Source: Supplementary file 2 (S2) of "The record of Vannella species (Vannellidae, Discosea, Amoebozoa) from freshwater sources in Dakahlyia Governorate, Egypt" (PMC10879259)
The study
The authors sampled water monthly for a year at the inlets of five water treatment plants in the Nile Delta, concentrated it by filtering and centrifuging, and looked for protozoans. They describe four kinds of the flattened amoeba Vannella from their form, size and locomotion, without naming them to species.

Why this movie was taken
It is part of the description of the amoeba the authors call Vannella sp.2, listed as its locomotive form. A live, untreated cell lies in a drop of water between slide and coverslip, filmed by phase contrast with a colour digital camera. There is no stain or fluorescent marker; the yellow-brown tone is not a label. In this genus the cytoplasm is divided into clear hyaloplasm, at the front of a moving cell, and granuloplasm, which holds granules and food vacuoles. Single panel with black borders; no printed clock or scale bar, and the frame interval and playback speed are not stated.

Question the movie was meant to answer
How does this amoeba move, and what do its outline, hyaloplasm and granuloplasm do over time?

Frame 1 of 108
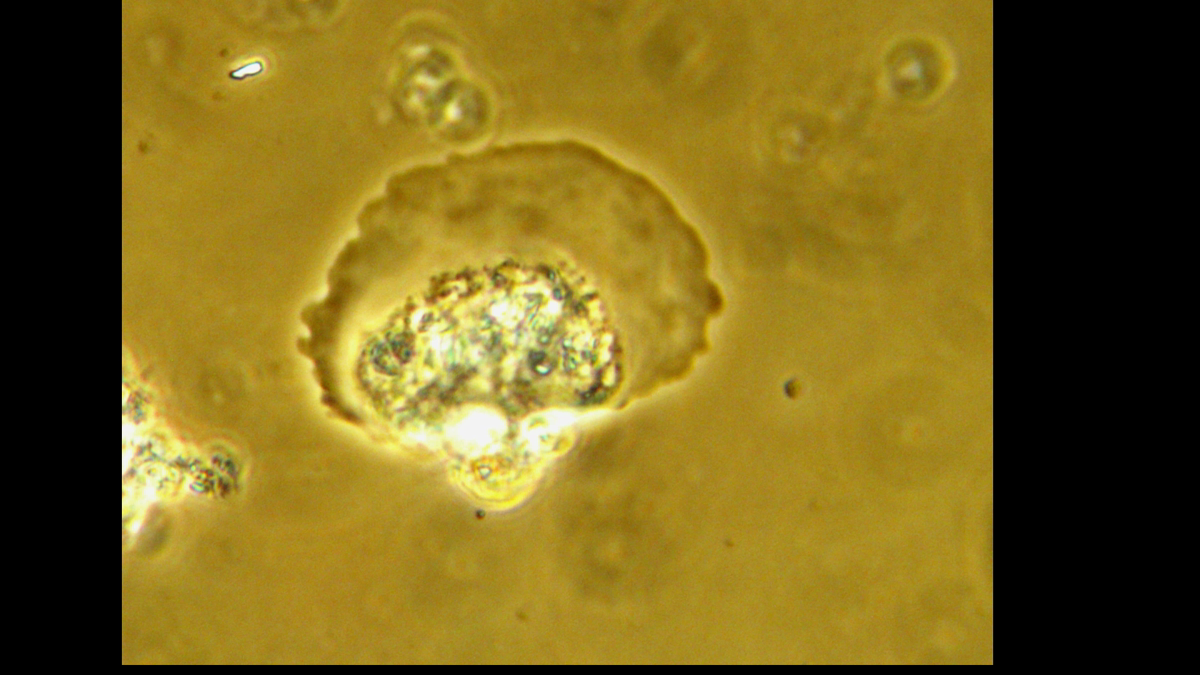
This is a single free-living Vannella, an amoeba that crawls as one broad, flattened fan instead of sending out separate pseudopodia. Its thin front sheet, the hyaloplasm, is clear because organelles are kept out, probably by a dense actin meshwork. In other crawling amoebae, actin polymerising at the leading margin pushes the membrane forward while adhesion to the glass gives grip and myosin-driven contraction draws up the rear. The granuloplasm is the thicker cargo behind, carrying the nucleus, mitochondria, food vacuoles and contractile vacuole. The movie asks how these two zones stay coordinated as the cell travels.

Here the amoeba already has its locomotive form. The hyaloplasm makes a wide crescent around the front and sides of the granuloplasm, nearly free of granules and evenly grey in phase, as expected of a thin, spread sheet. Its margin is smooth along part of the front but scalloped along the flanks, which suggests uneven local protrusion, adhesion or retraction. The granuloplasm is packed with refractile inclusions, so the cell has probably been feeding. Bright, rounded bulges at the rear mark thicker material, perhaps vacuoles or clinging debris. This polarity predicts travel toward the broad clear edge, but one frame cannot show movement.

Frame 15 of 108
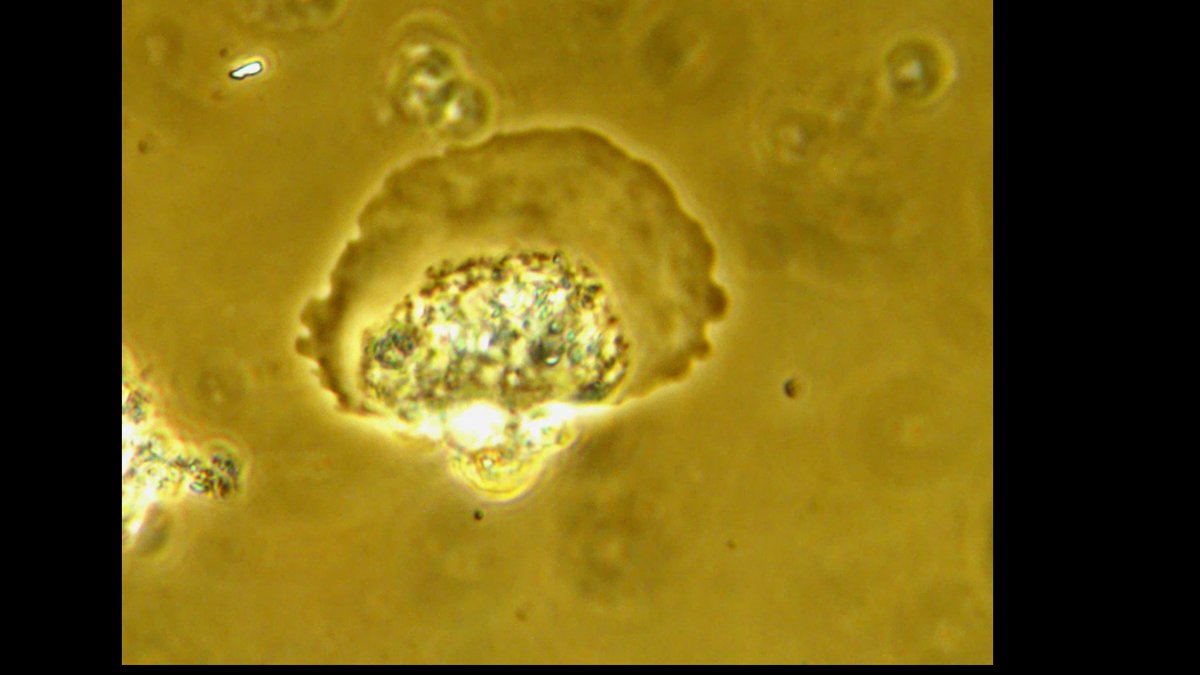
The amoeba is crawling toward its broad clear edge, as its polarity predicted. Against stationary particles on the slide, the front margin, the granuloplasm and the rear all advance by a similar small distance, so protrusion and rear retraction are nearly matched and the hyaloplasm keeps its width. The fan is therefore renewed as it travels, probably by actin assembly at the front with disassembly and contraction farther back.

The flanks behave differently: their scalloped lobes stay almost in place while the front moves on. They may be local adhesions, or folds where protrusion gives way to retraction; phase contrast cannot separate these. The granuloplasm moves largely as a unit, its recognisable vacuoles keeping their relative places while small granules shift among them, so there is little sign of the strong forward streaming seen in large tubular amoebae. The rear bulge travels too, so it is either part of the cell or firmly stuck to it.

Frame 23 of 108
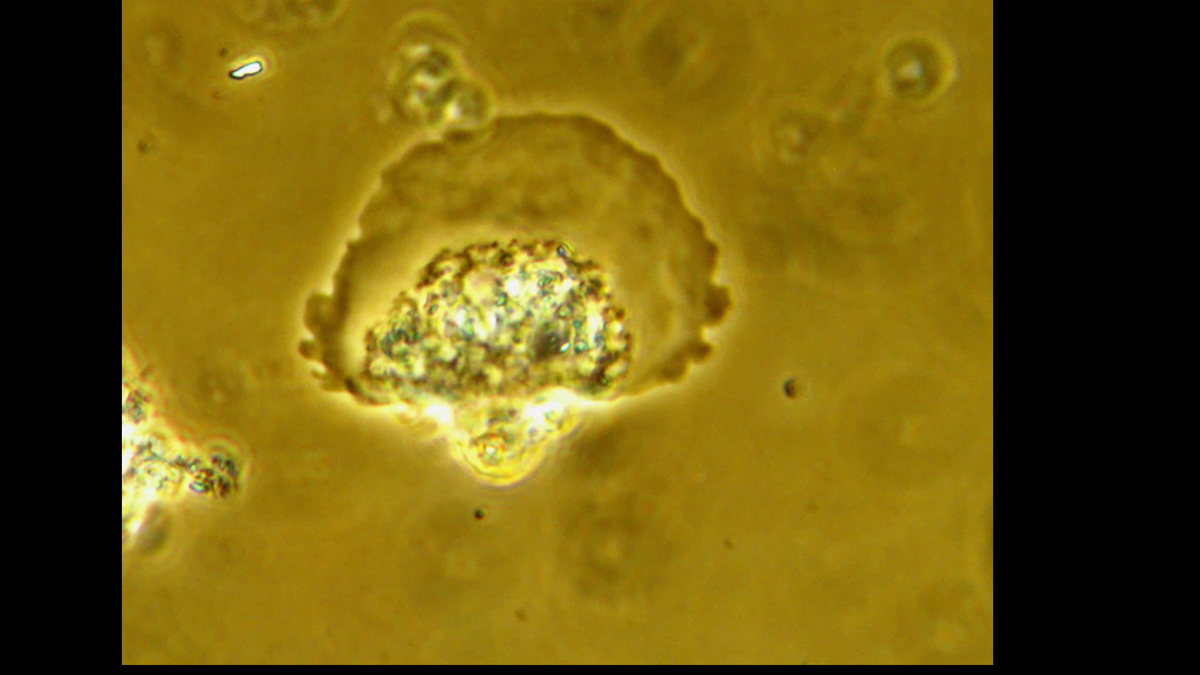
The amoeba has probably just emptied its contractile vacuole. The large, rounded, bright body at the rear of the granuloplasm persists through most of the interval, then is gone between two successive camera images (frames 22 and 23), leaving granular cytoplasm in its place. Because the file repeats each camera image about four times, this is the finest timing the record allows. Such a sudden loss, with neighbouring inclusions still sharp, fits discharge better than drift out of focus, though the expelled fluid cannot be seen. In freshwater amoebae this vacuole collects water entering by osmosis; in migrating Dictyostelium it lies at the rear and empties by fusing with the plasma membrane (PMC9344532). That makes clinging debris an unlikely explanation for this bright body; the granule-bearing bulge behind it persists and now looks more like cytoplasm of the tail.

Crawling does not visibly pause: front, granuloplasm and tail advance by similar small amounts, while the flank lobes still lag. Water expulsion therefore happens without loss of polarity or of the spread hyaloplasm. The leading margin now overlaps the edge of a particle cluster without a visible local collapse; the cluster is blurred, so it may lie above or below the sheet and true contact is not shown.

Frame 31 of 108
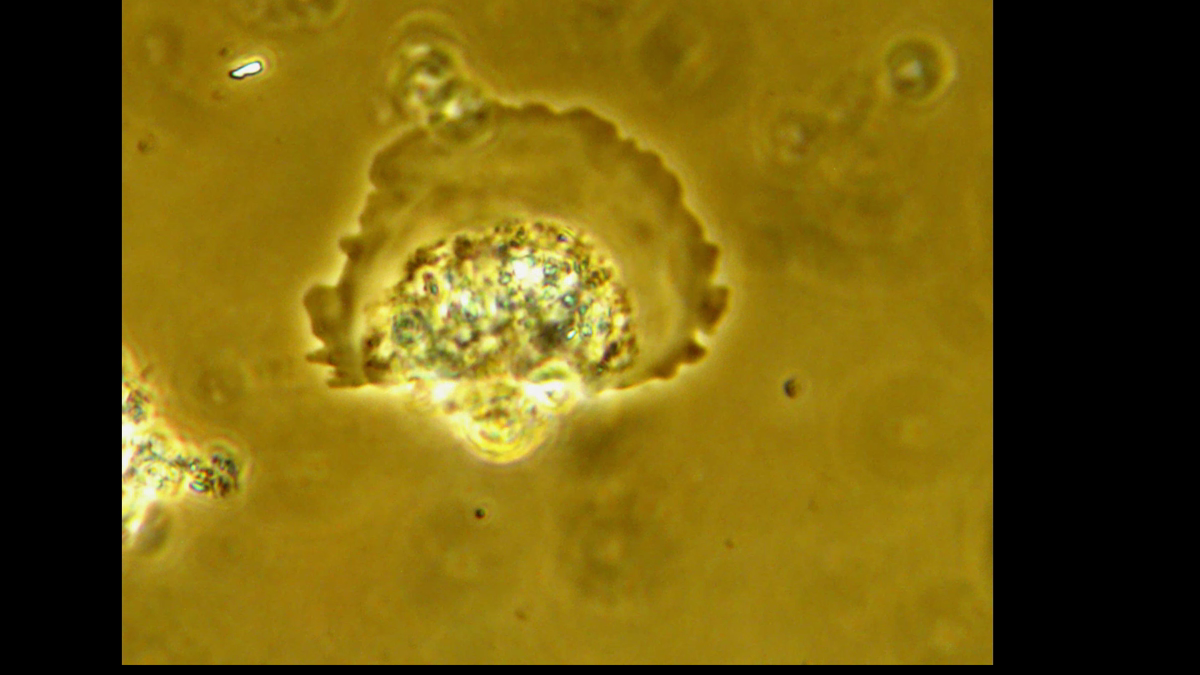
The amoeba's rear is now catching up with its front. The granuloplasm advances about two to three times as far as the middle of the leading margin, and the tail three to four times as far, so the hyaloplasm ahead of the granules narrows slightly. Retraction is briefly outpacing protrusion, which qualifies the near-match seen earlier; contraction of the rear cortex, probably actomyosin, could push the granular cytoplasm forward.

The margin is also becoming uneven. Small scallops now run over the front and its shoulders, where the edge was smoother, suggesting that protrusion is breaking into local advances and stalls. On the flanks, the lobes stay almost fixed to the slide while the margin between them draws in, leaving sharper, tooth-like points. This favours local adhesion holding them, though folding remains possible.

The front overlaps more of the particle cluster without a visible detour. A rounded, bright-rimmed body stands out beside the tail base; it could be a refilling vacuole or a bulge of cytoplasm.

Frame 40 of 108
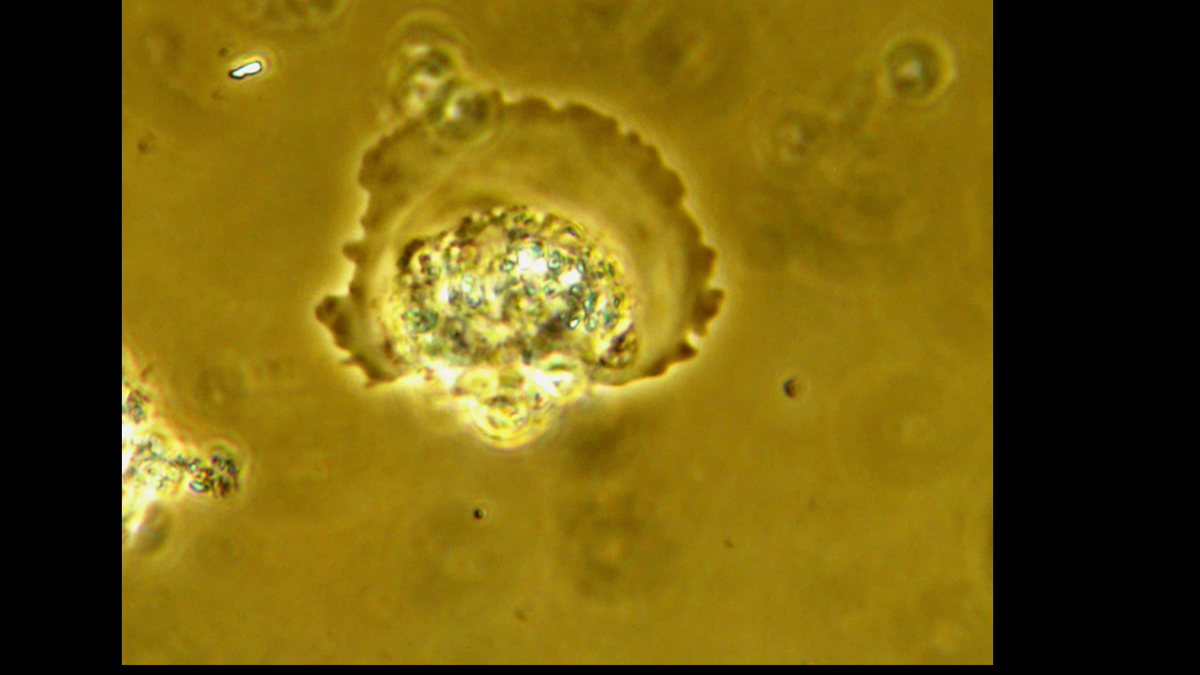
The amoeba is letting go of the glass at one rear flank, on the same side as the particle cluster. Lobes that had lagged there, almost fixed to the slide, hold through most of the interval and then draw inward by frame 40; the spikes behind them begin to shorten earlier and become blunter. Holding and then yielding fits adhesions giving way under tension, probably from actomyosin contraction, better than passive folds. The opposite flank retracts much less, so release is local.

The rear is still catching up: granuloplasm and tail advance roughly three times as far as the leading margin, narrowing the clear sheet ahead, and the tail projects less. The granuloplasm also withdraws from the releasing flank and becomes more compact, as if its rear corner were freed. Faint arcs in the hyaloplasm ahead of it may be folds or thickness steps.

The bright body beside the tail base does not visibly enlarge, so refilling of a vacuole remains unsupported.

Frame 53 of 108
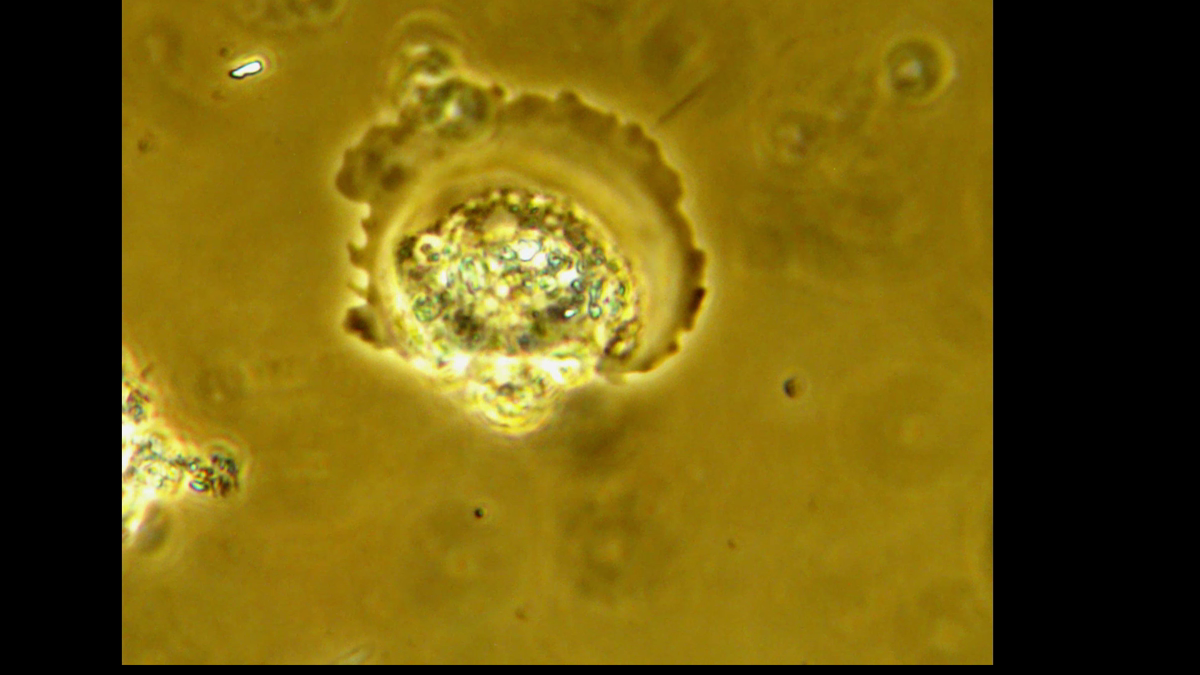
The amoeba is redistributing its clear sheet: both rear flanks draw in while a new lobe pushes sideways from the front shoulder beside the particle cluster. A small bulge there becomes distinct about midway through the interval, then grows into a rounded lobe with dark patches, probably locally thicker or ruffled hyaloplasm. Local actin assembly could drive it, possibly aided by cytoplasm displaced from the rear. Contact with the particles might have triggered it, but one lobe cannot show that, nor yet a turn.

The rear lobe on that side keeps retracting, leaving thin teeth along the flank ahead of it that suggest persistent attachments. The opposite rear margin now withdraws as well, so release is no longer confined to one side and the whole fan narrows.

The granuloplasm and tail still advance more than most of the leading margin. Curved bands around the granules sharpen, consistent with hyaloplasm thickening or folding as the cargo closes up behind it.

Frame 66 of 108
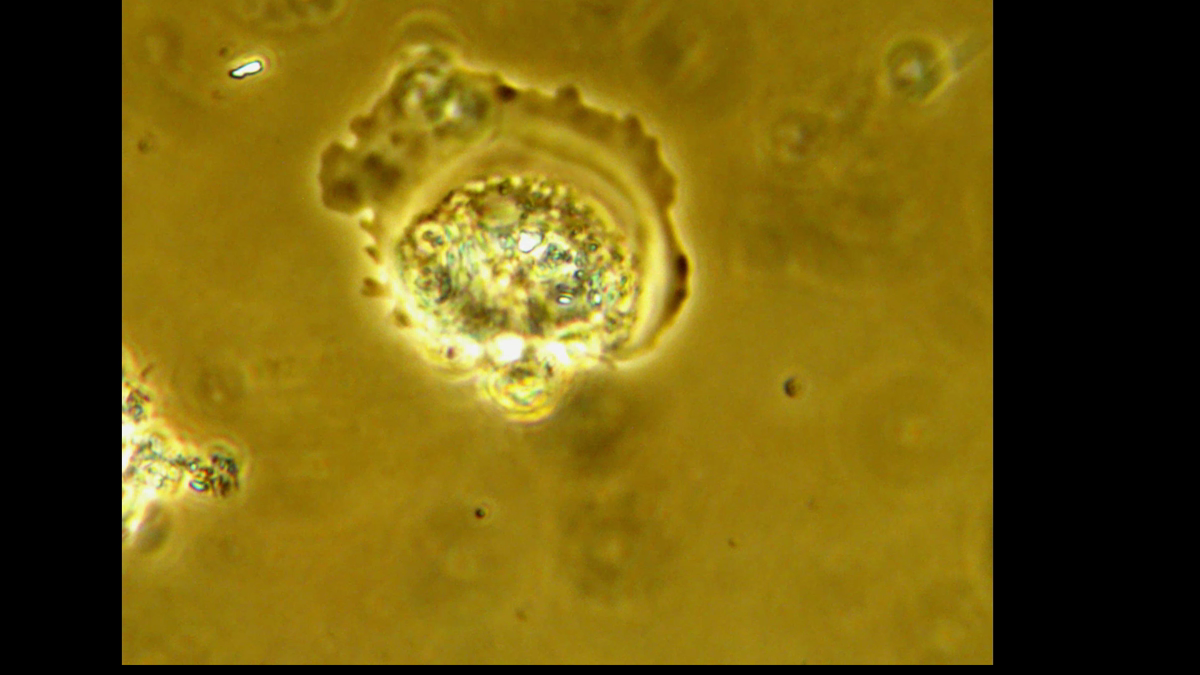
The amoeba is shifting its clear sheet toward the particle-cluster side, so the shoulder lobe now looks like the start of a turn. That lobe keeps extending outward, and the neighbouring margin spreads farther around the cluster, while the opposite flank draws inward and the rest of the front barely advances. Actin assembly is probably concentrated at this shoulder, with contraction stronger elsewhere. Attraction to possible food is only a guess, and no engulfment is visible.

Release continues at both rear flanks. The rear lobe beneath the new protrusion shrinks sharply early in the interval, then dwindles to a remnant; the teeth ahead of it persist, but shorter. The opposite rear margin becomes smoother and narrower, with a fine strand that may be a retraction fibre.

The granuloplasm rounds up and moves forward with the tail, but has not clearly swung toward the lobe, so steering appears to begin in the hyaloplasm. Bright, rounded bodies become distinct at the tail base. One of them, in the middle, appears by frame 57 close to where the emptied vacuole lay and is about half its width, so it is the best candidate for a new contractile vacuole.

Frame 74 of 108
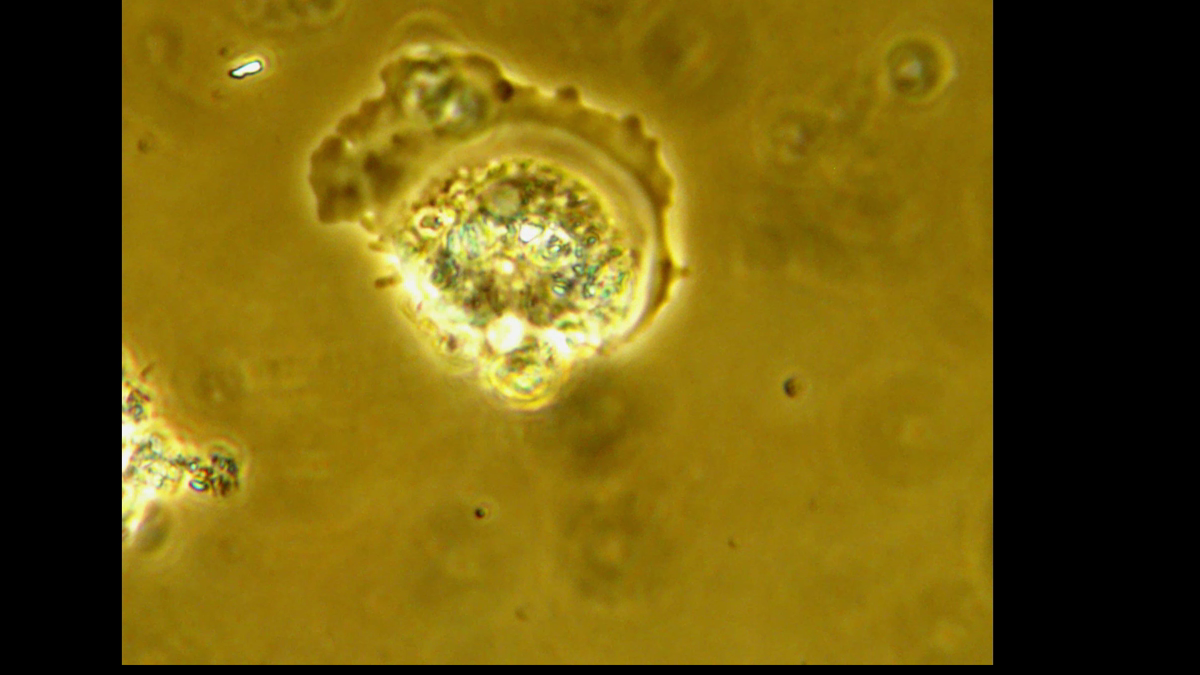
The amoeba keeps drawing its body up behind a front that has mostly stopped. The granuloplasm and tail move forward while most of the leading margin stays put. Protrusion continues in two places, both on the particle-cluster side: the shoulder lobe pushes outward slightly, and a small rounded lobe appears at the margin just beyond the cluster and advances by a similar amount. Protrusion is therefore biased toward that side, but already divided, and the cell's axis has not changed.

Both flanks lose clear sheet. On the shoulder lobe's side, granules now lie almost against the margin, and one of the persisting teeth stands out as a thin spike. On the opposite flank, a broad dark patch narrows as the edge draws in around a single pointed tooth. A point that stays out while its neighbours retract again favours local adhesion under tension, probably from cortical contraction.

The curved bands ahead of the granules merge into one sharper, more forward arc. This looks like the front of the thick cell body advancing over the spread hyaloplasm, more than independent folds. The round bright body at the tail base widens by about a third, as expected of a contractile vacuole taking up water. A pale round body in the front granuloplasm becomes clearer, but whether it is nucleus or vacuole is unresolved.

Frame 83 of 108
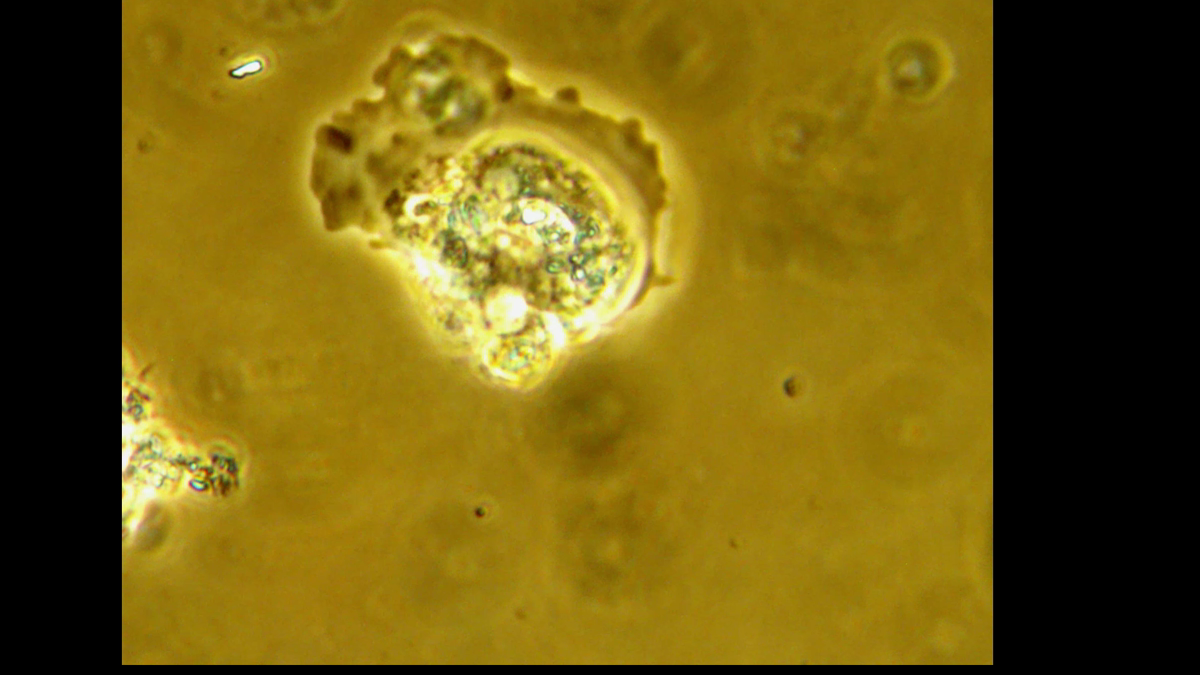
The amoeba's main protrusion is passing from the shoulder lobe to the margin beyond the particle cluster. The shoulder lobe stops extending, while the clear sheet beyond the cluster pushes out clearly and becomes the fastest-advancing part of the edge. A dense dark patch appears in the stalled lobe, perhaps a ruffle or thickened fold.

The granular cargo still moves mainly straight ahead with the tail. Late in the interval granules move into the clear band behind the forward arc and almost fill it, which supports the arc being the front of the thick cell body. Only the granuloplasm's front corner extends toward the shoulder lobe. Rear contraction probably pushes cytoplasm toward the least resistance, where the cortex may be weaker, though granules could also have been freed by a loosening of that cortex.

On the opposite flank the clear sheet keeps withdrawing, leaving the single tooth as a finer spike, as expected of a persistent attachment. Outside that flank a broad, faint bright band does not withdraw with the in-focus margin; it may be only the halo of a thickening cell, or thin hyaloplasm out of the focal plane. The thin spike on the shoulder lobe's side disappears, so that anchor has probably released. The round body at the tail base enlarges slightly, and the pale body moves with the granuloplasm and remains unidentified.

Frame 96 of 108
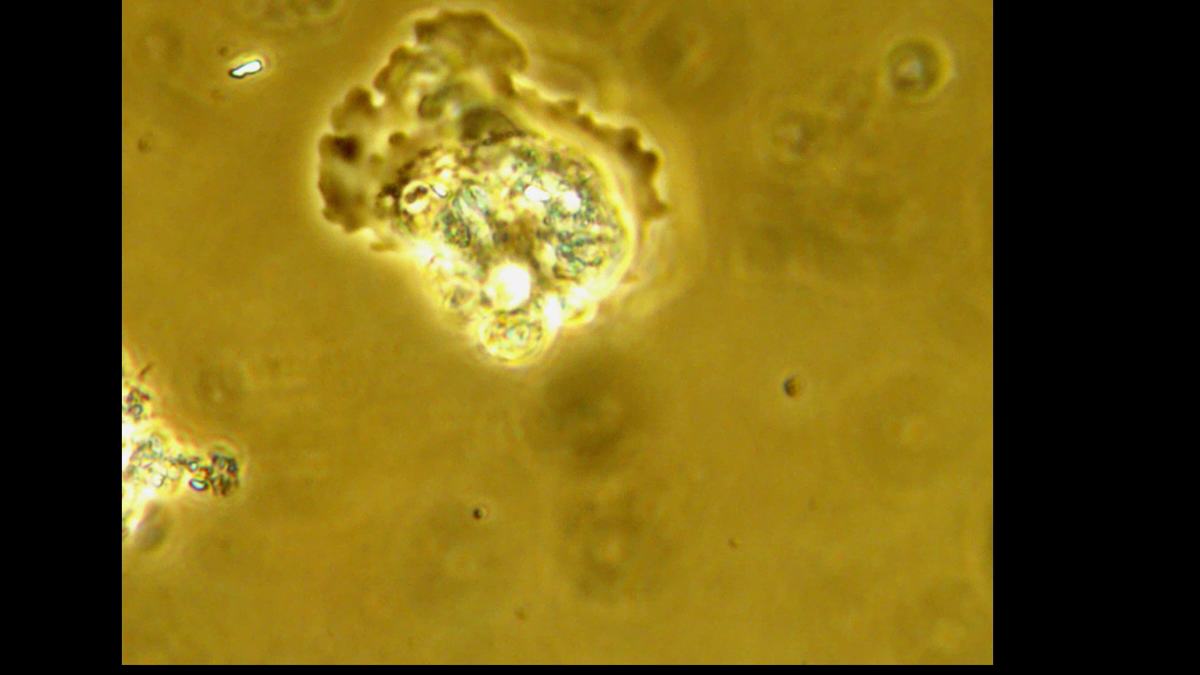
The amoeba now protrudes mainly ahead, beyond the particle cluster. Throughout the interval, and fastest at its end, the clear sheet there spreads into a broad, scalloped lobe, while the shoulder lobe draws in slightly and becomes more notched. The earlier "turn" therefore now looks like one of several competing protrusions, with actin assembly probably shifting between them.

The granular body keeps advancing behind this front. Late on, a smooth, dark, rounded bulge appears at the front of the granuloplasm, beside the cluster, where the bright arc is interrupted. Cytoplasm may be pushing through a weakened cortex as the tail draws up behind it. The cluster's appearance also changes as the thick body overlaps it, so displaced or engulfed particles are an alternative.

The opposite flank's tooth disappears last, as an anchor releasing would. Outside that flank and the adjoining front, a faint second outline separates from the in-focus margin and spreads outward while that margin withdraws. Stationary specks stay as sharp as before, so this is more than refocusing: the cell is probably extending thin hyaloplasm off the glass, though a thicker body's halo may contribute. The round rear body widens again, by roughly a sixth. A single vacuole growing steadily where one had vanished makes refilling of the contractile vacuole likely.

